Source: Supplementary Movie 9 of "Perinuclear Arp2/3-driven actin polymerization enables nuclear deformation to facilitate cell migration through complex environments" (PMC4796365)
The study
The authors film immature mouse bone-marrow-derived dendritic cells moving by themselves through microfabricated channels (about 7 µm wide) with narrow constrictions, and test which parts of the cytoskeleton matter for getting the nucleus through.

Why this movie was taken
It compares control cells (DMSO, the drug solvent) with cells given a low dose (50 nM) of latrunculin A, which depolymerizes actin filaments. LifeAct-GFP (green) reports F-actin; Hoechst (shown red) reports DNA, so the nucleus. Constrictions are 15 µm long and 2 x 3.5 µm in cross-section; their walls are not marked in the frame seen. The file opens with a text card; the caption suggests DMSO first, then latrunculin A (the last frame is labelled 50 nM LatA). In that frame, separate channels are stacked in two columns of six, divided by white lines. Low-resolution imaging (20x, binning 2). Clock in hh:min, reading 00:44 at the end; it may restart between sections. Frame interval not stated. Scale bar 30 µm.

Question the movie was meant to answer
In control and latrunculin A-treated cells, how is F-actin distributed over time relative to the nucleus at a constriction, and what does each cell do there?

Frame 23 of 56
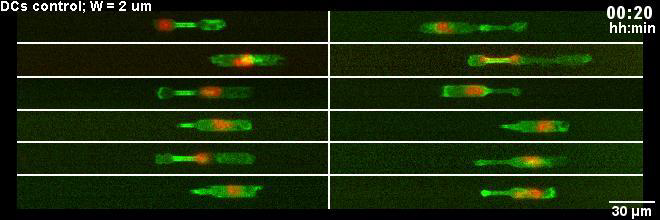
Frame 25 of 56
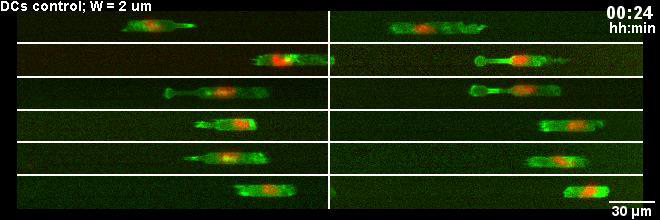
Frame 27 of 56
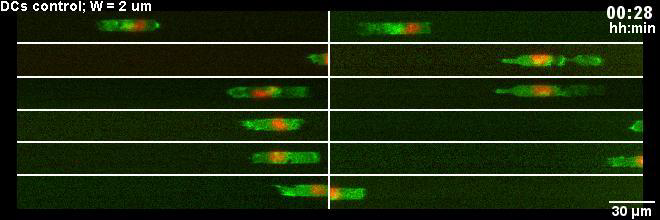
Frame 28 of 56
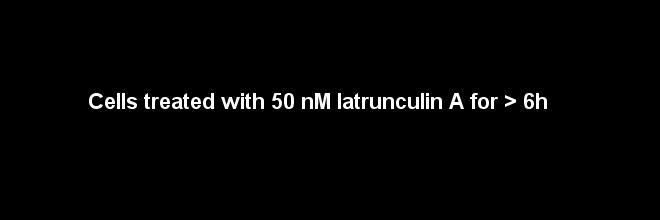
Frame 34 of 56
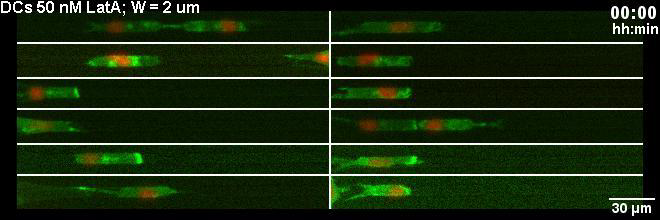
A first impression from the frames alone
Neck F-actin seems to hand over to the far rim of the front when a cell gives up. Seen: in stalled cells the bright LifeAct neck dims within a few minutes of a bright ring or crescent appearing at the end of the nucleus-free front. The treated second right cell loses its compact neck signal by 00:34 and shows a ring by 00:36. The top right neck fades as its front end brightens at 00:30-00:34. The third right cell gains a crescent at 00:34. A stalled control shows a similar sequence at 00:20-00:22. Inference: one limited actin pool may switch between a neck network and a contractile rear, so neck loss could mark the decision to reverse. Latrunculin lowers free monomer, which should sharpen such competition. Simple geometric collapse of the front could also brighten its rim.

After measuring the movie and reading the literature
A reversing cell's old front brightens while retracting
When some immune cells fail to bring their nucleus through a narrow gap and turn back, the part already through shrinks and its far edge brightens for actin like a tail, but in 6 of 7 measured reversals the signal lost from the gap was matched mainly by gain in the cell body, not at that edge.

Not testable here, and so stated first: whether the bright rim is contractile in the same cells, and whether membrane crowding explains it. No movie combines LifeAct, myosin and a membrane marker.

Dendritic cells that fail to bring their nucleus through a 2 µm gap often sit with a bright actin neck in the gap and a lobe beyond. The first reader saw the neck dim as the lobe's far rim lights up, and proposed that one limited pool is handed from neck to rim.

The sight is real in 5 of 10 tracked reversal attempts, one control and four latrunculin cells. It is missing in one clean latrunculin reverser (L3) and incomplete in a second control. It recurs in both undrugged reversers measured in Supplementary Movie 4, so latrunculin is not needed.

The handover is not supported. At the abrupt neck drop, the cell body gains most of the signal in 6 of 7 reversals; only second right sends it forward. Neck loss comes first in 1 of 5 cells, in the same two-minute step in 2, and after the rim in 2. The abrupt drop follows the front's farthest point in 5 of 5, although a slower neck decline begins before or near it in three. Step changes of neck and front correlate at -0.33 (68 steps), no stronger than dividing a fixed total gives by arithmetic (inference). In 6 of 9 passing controls a retracting tail is bright while the neck stays bright.

The better reading, at about 65%, is polarity reversal: the leading lobe stops, retracts and acts as a new rear. Shrinkage contributes strongly (area-rim r -0.71 to -0.99). It may not be enough: in 3 of 5 cells the retracting lobe is clearly brighter than the advancing lobe at like area; in one it is not. The single myosin IIA-GFP reverser shows myosin concentrating in the old leading lobe, which then trails. But that lobe's total myosin does not rise and its nucleus had already passed, so this is consistent with, not proof of, contractile identity.

The source paper describes neck actin in non-passing cells. Supplementary Fig. 8C prints a bright front lobe before withdrawal, unmentioned in its legend. Retracting protrusions becoming rear-like are known in dendritic cells (PMC7265309), and competing actin pools have been proposed with the opposite sign at retraction (PMC12307229). What is left is the constriction setting and the signal budget: a new case of a known kind, of modest interest.

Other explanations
1) Pure shrinkage of the lobe (about 20%). For: r(area,rim) -0.71 to -0.99 in 5 of 5; myosin total flat. Against: advance/retraction difference in 3 of 5; L3 shrinks without a rim.
2) Limited pool handed from neck to rim, marking the decision (about 8%). For: neck and rim anticorrelate in 4 of 5; R2 sends signal forward; during the stall front sum rises in 6 of 9 cells, and neck falls as front rises in the 1.5 µm cell (101 to 67; 62 to 87 thousand). Against: body gains most in 6 of 7 collapses; rim first in 2 of 5 here and in the 1.5 µm cell (rim 120 from id 371, neck still 210 at 377); L2 keeps bright neck and rim together; step changes r = -0.33 neck-front, n = 68, no stronger than the about -0.5 that splitting a fixed total in three equal parts gives (inference).
3) Latrunculin sharpens competition (under 3%): 1 control and 2 undrugged cells do it too; rates not testable.
4) Artefact (under 2%): little saturation, asynchronous events.
5) Neighbour contact: possible in LatA L1 and L5 only.

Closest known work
Nearest: PMC7265309 (opened, keyword passages): dendritic-cell protrusions that lose a path choice retract, with Lfc and myosin light chain accumulating at retraction sites and repolarization. Same: an old protrusion becomes rear-like. Left as new: the failed nuclear passage, the neck actin and the signal budget.
PMC12307229 (opened, keyword passages): central and protrusion actin in dendritic cells anticorrelate and might compete; lamellipodium retraction comes with a central INCREASE. Same: two-pool idea. Differs: here retraction comes with neck loss.
PMC8595366 (opened, keyword passages): optogenetic reversal of HL60 in channels; direction flips before Cdc42 polarity. Differs: cell type, no constriction.
PMC7153896 (abstract only): depolarization and repolarization at microlane ends.

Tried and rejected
Handover budget (rejected in 6 of 7). Lag analysis: no consistent lead, short traces. Step reciprocity with boundary moved -4 to +8 px: -0.33 to -0.37, stable but weak. Passing control cells as a check: 6 of 9 have a retracting tail rim of at least 100 while neck top is above 150 (e.g. L4 frame 21: 158 and 189); L5, R3 and R5 do not, so a bright cap does not require neck loss, but is not universal. My earlier reading of the myosin cell as gain of myosin was withdrawn: only concentration rises, not the lobe total. LatA L1 and L5 set aside for neighbour contact; w1 rear sum is contaminated by a second cell at ids 533-543 only. Myosin neck values not used (nucleus crosses the window).

